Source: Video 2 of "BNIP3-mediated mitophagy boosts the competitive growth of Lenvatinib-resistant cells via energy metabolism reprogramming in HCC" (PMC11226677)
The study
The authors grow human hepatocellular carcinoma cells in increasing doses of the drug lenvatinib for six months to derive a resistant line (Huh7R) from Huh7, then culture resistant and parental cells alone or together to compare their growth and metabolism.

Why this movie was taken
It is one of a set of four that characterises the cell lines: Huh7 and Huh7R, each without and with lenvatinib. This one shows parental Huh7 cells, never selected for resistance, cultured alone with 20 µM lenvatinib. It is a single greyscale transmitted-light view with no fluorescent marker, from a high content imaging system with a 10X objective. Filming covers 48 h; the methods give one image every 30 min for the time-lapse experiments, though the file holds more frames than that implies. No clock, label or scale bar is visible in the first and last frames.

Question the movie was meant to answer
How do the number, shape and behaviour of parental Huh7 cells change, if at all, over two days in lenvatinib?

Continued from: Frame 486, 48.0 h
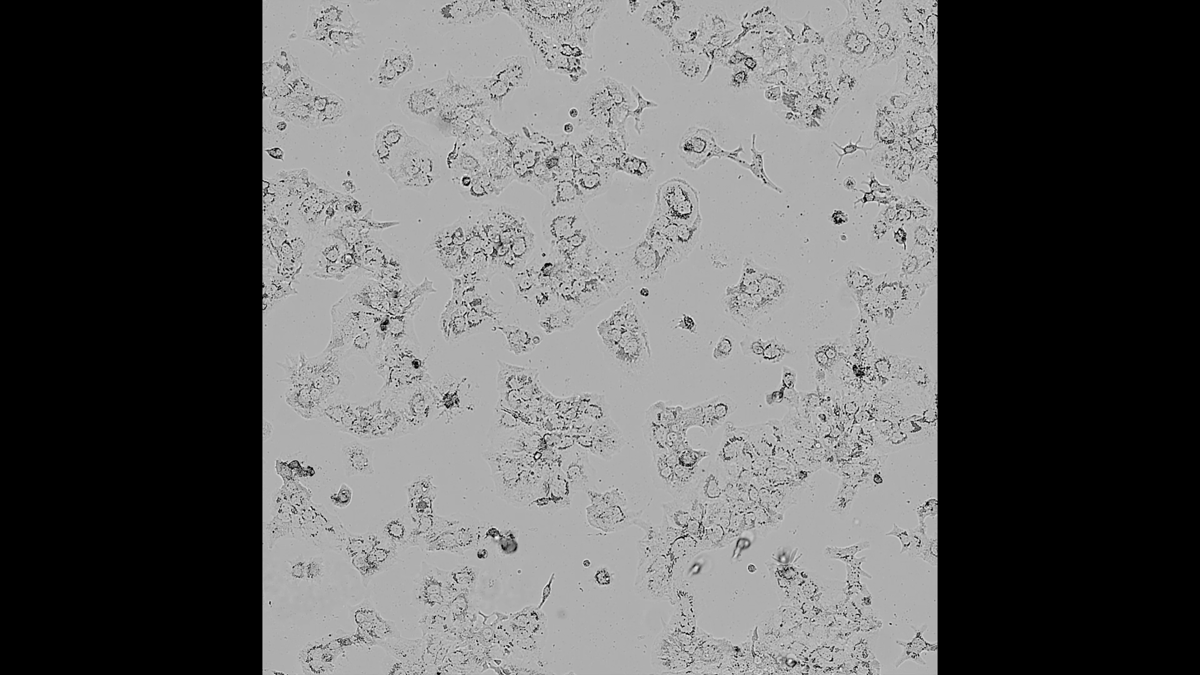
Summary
Huh7 cells hold the dish through adhesions, pull on them with actomyosin and join neighbours into islands. Their growth can depend on FGF19-FGFR4 signalling, which lenvatinib blocks (known from other work, PMC7935880). In the first hour or so islands smoothed and tightened while many single cells drew in, and a minority blebbed reversibly. Contraction then opened islands: by 11 h many were star-shaped networks, and by 17-20 h some arms tore or detached. Untreated Huh7 also became star-shaped. Divisions ran throughout: at least eight cells rounded and split before 21.6 h (first at 5.7 and 6.7 h), and others at 29.0, 35.4, 37.9-38.4 and 47.6 h. Between 21.6 and 21.9 h the recording breaks in all four cell-line movies, probably losing about 7-12 h, so later labels understate time in drug. After it the islands were flat and pale, and losses fell mainly on lone or compact cells, with one probable cell shed from a spread patch by 36.2 h. By 48 h the cells were mostly flat and attached in joined islands, with fewer small, round single cells and about half the dish still bare.

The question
Largely answered for expansion, not for cell number. Covered area was about 52% at the start, 47% at 1.3 h, 53% around the break and 49% at the end; untreated Huh7 rose from about 45% to 88%, and resistant cells in lenvatinib from about 64% to 90%. Parental cells in lenvatinib therefore failed to expand, although the drug neither killed most cells nor fully stopped division. Detachment and collapse of single cells (for example 31.8, 36.2 and 46.8 h) offset divisions. Shape changes are weaker evidence, since star-shaped contraction and the flattening at the break are shared with untreated cells. Area is not number, each condition is one field, and slower cycling, death and lower spreading cannot be separated without nuclear counts.

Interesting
1. The apparent overnight respreading at 21.6-21.9 h is a shared break: all four movies jump in one step, and a crystal in one dish shifts. In those unrecorded hours untreated cells gained ground while treated cells did not. The break is clear, its length only estimated. Recorded acquisition times would settle it, and any time-based growth rate should be refitted.

2. Scattered cytoplasmic granules at 0 h become dark clusters, often ringing clear nuclei, already before the break and strongly by 26.7-48 h. These could be lysosomes, lipid droplets or mitochondria gathering under stress, or simply organelles revealed by flattening. Resistant cells in lenvatinib also darken with granules. Stain with LysoTracker, BODIPY and a mitochondrial dye, with and without drug.

3. Rounding has two outcomes. Most clear cases split within about two hours, whereas a left-island cell that darkened by 43.2 h stays shrunken to the end, as do some lone spiny cells from 26.7 h on. The latter may be arrested in mitosis, drug-tolerant, or dead but attached. Test with a histone reporter, propidium iodide and a caspase reporter, then wash out the drug.

